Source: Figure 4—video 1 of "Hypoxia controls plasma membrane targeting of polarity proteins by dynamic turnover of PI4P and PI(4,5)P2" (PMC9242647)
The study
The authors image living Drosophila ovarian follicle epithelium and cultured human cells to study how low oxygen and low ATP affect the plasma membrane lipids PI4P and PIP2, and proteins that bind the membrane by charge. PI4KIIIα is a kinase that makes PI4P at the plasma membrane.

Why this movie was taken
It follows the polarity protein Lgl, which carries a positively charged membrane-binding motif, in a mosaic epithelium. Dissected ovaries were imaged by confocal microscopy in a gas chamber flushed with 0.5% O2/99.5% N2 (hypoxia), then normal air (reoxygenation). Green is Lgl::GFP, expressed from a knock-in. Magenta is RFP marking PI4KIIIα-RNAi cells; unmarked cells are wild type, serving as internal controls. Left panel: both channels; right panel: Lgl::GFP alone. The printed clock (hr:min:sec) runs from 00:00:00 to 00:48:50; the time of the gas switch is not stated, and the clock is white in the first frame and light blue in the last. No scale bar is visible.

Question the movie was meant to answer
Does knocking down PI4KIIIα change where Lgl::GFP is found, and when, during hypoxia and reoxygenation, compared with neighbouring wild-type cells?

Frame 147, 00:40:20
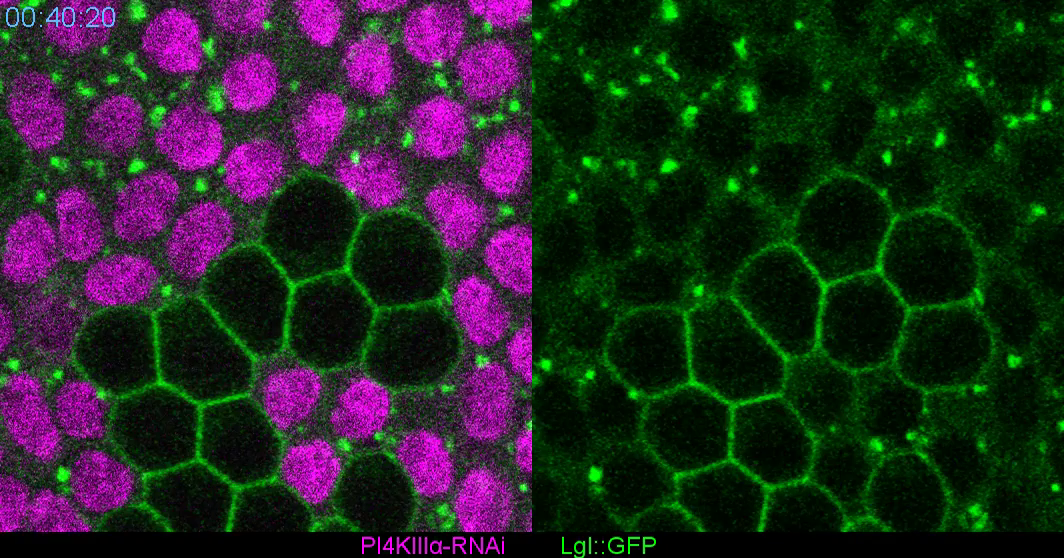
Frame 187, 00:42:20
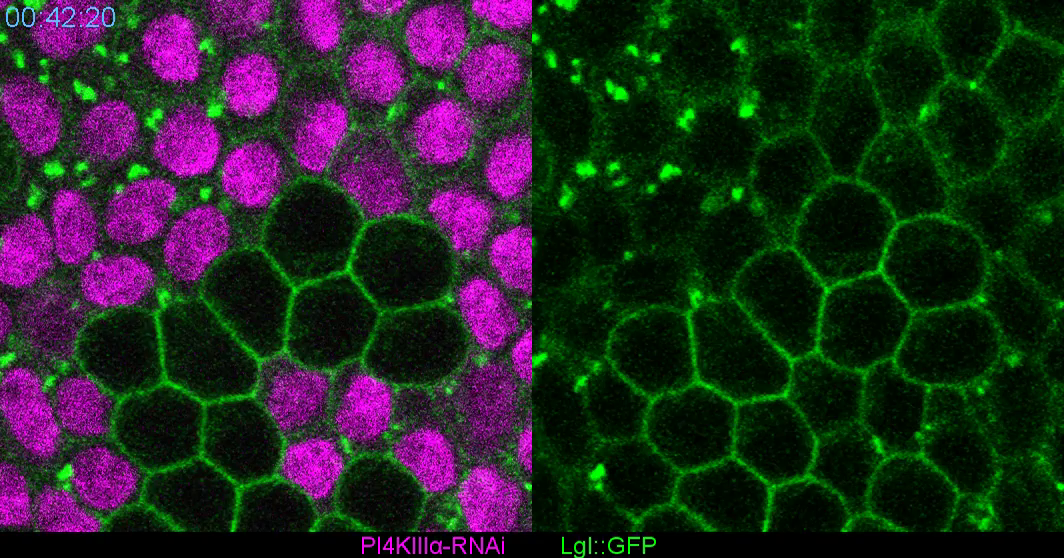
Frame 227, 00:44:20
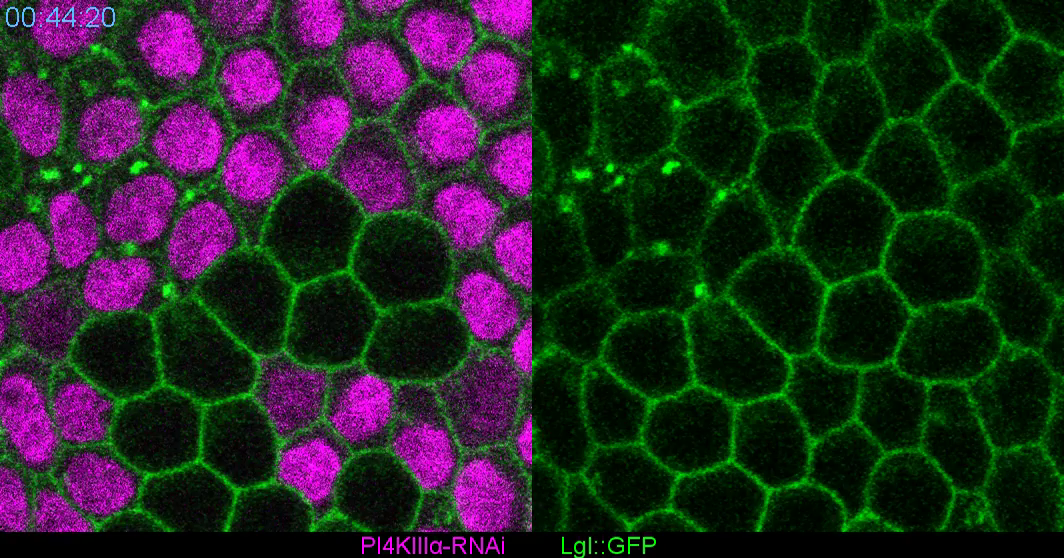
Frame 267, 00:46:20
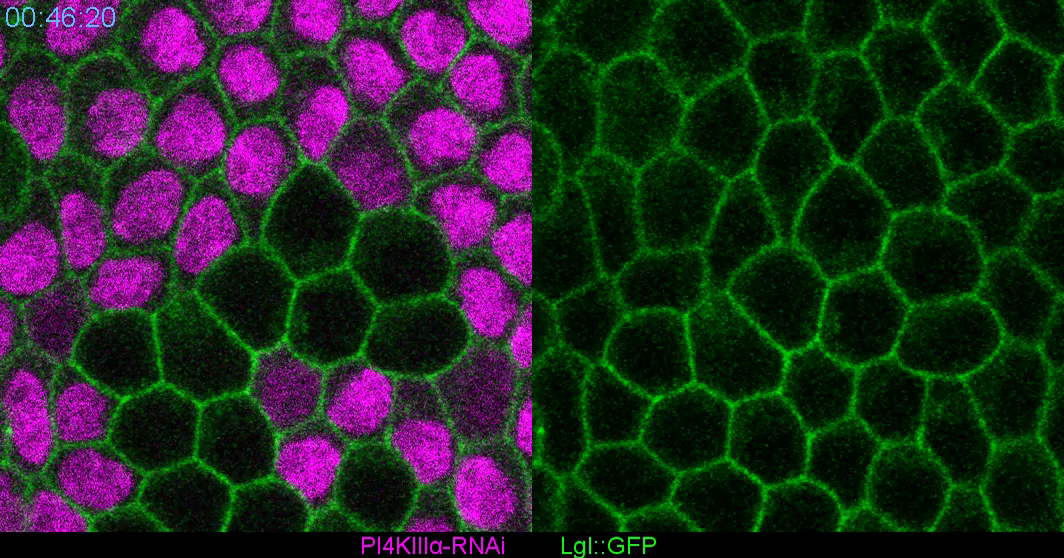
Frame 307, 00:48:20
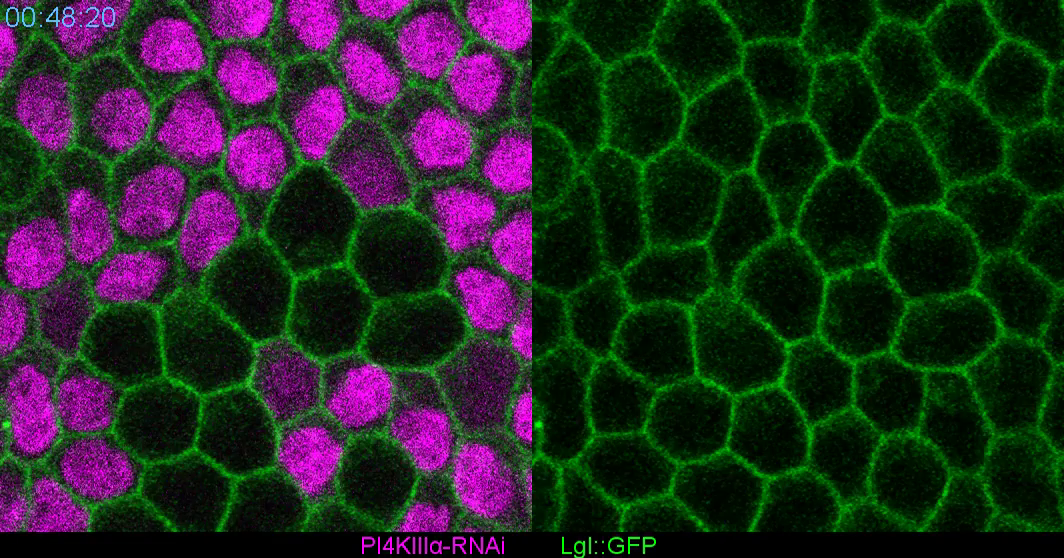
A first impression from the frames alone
A few RNAi cells at the clone boundary regain nuclear RFP, then lose it again while rebuilding normal Lgl outlines. Seen: after refilling, these nuclei dim from about 40-41 min, and RFP becomes diffuse and weak while neighbouring nuclei stay bright. The lower-right cell shows its RFP spread over an enlarged, soft-edged area. None rounds or divides, and all regain Lgl borders. All four contact wild-type cells, though the number is too small to prove a boundary effect. Inference: reoxygenation may damage the nuclear envelope or plasma membrane of individual cells, with RFP leaking out while inner-leaflet charge recovers. Boundary mechanics or exchange through ring canals, known to link sister follicle cells, are other possibilities, although no neighbour visibly gains RFP.

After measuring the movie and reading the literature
Two reoxygenated cells lose nuclear red marker twice
After oxygen returned, 2 of 29 marked fly ovary cells in one movie refilled their nuclei with a red marker and then lost most of that excess again (one completely) while the nucleus still seemed to be in view; why they did so is untested.

The decisive test, a z-stack with a chromatin or envelope marker, cannot be run on this single-plane movie, so what follows rests on an indirect check of focus.

When oxygen runs low, the red marker in these PI4KIIIα-knockdown follicle cells spreads from nucleus to cytoplasm, and when air returns it is drawn back. The first reader noticed a few cells that fail at this second step, and that is confirmed. Of 29 marked cells, three refill and dim again and one never refills; none of 20 tracked controls ends near them (138-200). The lower-right nucleus falls from 146 to 57, equal to its surround, within a few minutes; the lower-left falls from 163 to 84 by the end and stays somewhat above its surround; the top cell falls from 161 to 107.

Nuclei do slip out of focus in this tissue: two are dim at the start and bright later, and one in the rbo movie loses both its RFP and its nuclear shadow. Lgl::GFP, kept out of nuclei, offers a separate view. In the lower-right cell the GFP shadow stays dark (17.5 to 15.7) and the same size while RFP drops by more than a third, and a faint nuclear outline persists. The lower-left cell looks similar, but its GFP ratio rises late (0.24 to 0.42), as the top cell's does, and both lower cells have shadows slightly brighter than most controls. One control nucleus also misbehaved under this test. I therefore hold the in-view reading at about 0.6 and 0.5 for these two cells and leave the top and left-end cells undecided.

If the nuclei stayed in view, a large rupture is unlikely because Lgl did not enter; lysis is unlikely because Lgl outlines return; mitosis is unlikely because Lgl leaves the cortex of dividing follicle cells; bleaching is excluded by steady neighbours. A second failure of import, or of the pore barrier to small proteins, is the simplest inference, but it is untested. So are its cause and any link to PI4KIIIα, since wild-type cells carry no red marker. The fall of whole-cell RFP below its hypoxia level is unexplained and fits focal exit too. The boundary pattern is not established: 15 of 29 marked cells touch wild-type cells (p = 0.057).

None of five other movies shows a clear repeat. The paper passages I read treat RFP as a label; Figure 4A includes a frame with the dim nuclei without comment. Stress is known to block import of a similar red reporter in cultured cells. What is left as new is the relapse, seen in two cells.

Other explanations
1. Nucleus drifts out of the focal plane. For: happens in this material (rbo cell; two upper-left nuclei dim at frame 1 and bright later); final RFP matches neighbours' cytoplasm; lower-left GFP ratio rises late. Against: lower-right void GFP does not rise while RFP falls; outline visible. About 0.25 for the lower cells, 0.5 for top and left-end.
2. Large nuclear-envelope rupture (first reader's main idea). Against: Lgl::GFP does not fill the nucleus and loss is gradual. About 0.1; Lgl::GFP is large and mostly membrane-bound, so a small hole cannot be told from the best explanation.
3. Plasma-membrane lysis. For: whole-cell RFP falls. Against: Lgl outlines recover, no rounding. 0.05.
4. Mitosis. Against: Lgl leaves the cortex in mitotic follicle cells (PMC4291145), not here. 0.03.
5. Selective bleaching. Against: adjacent nuclei in the same scan stay flat. Below 0.02.
6. Leak through ring canals to RFP-positive siblings. For: falling whole-cell RFP. Against: no WT neighbour gains RFP. 0.1 as a contributor; gain in RFP-positive siblings untested.
7. Early apoptosis with leaky pores (PMC7184752): a possible cause of the best explanation; untested, the movie ends too soon.

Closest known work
Nearest opened: PMC2793512 (passages): the nuclear/cytoplasmic ratio of NLS-mCherry as an import readout; oxidant inhibits classical import. Same: a small red nuclear reporter losing nuclear enrichment under stress. Differs: cultured cells, diethyl maleate. Left as new: refilling followed by a second loss after reoxygenation, in 2 cells.
PMC7184752 (passages; review): nuclear permeability rises early in apoptosis, caspase-dependent or not. Differs: not hypoxia in fly epithelium.
PMC4291145 (passages): Lgl goes cytoplasmic in mitotic follicle cells; used against mitosis.
PMC9242647 (source, passages): same movie, nuclear RFP not discussed.
Not opened, abstracts only: PMC4962089 (repetitive transient nuclear ruptures in lamin-deficient cells); PMC12945098 (nuclear pores under energy depletion).

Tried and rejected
Held-out GFP void/cytoplasm ratio: contaminated by returning membrane Lgl, and it runs partly against me in the lower-left cell; I relied more on absolute void GFP, which is also imperfect (control c28). Nucleus-minus-cytoplasm RFP in a check was spoiled by bright neighbours (negative values for lower-right). Automatic tracking across six movies gave many false drops. Controls c18 and c31 jump in a check and were not relied on. Boundary effect: not established. Literature searches returned mostly unrelated papers, so absence from print is weakly tested.

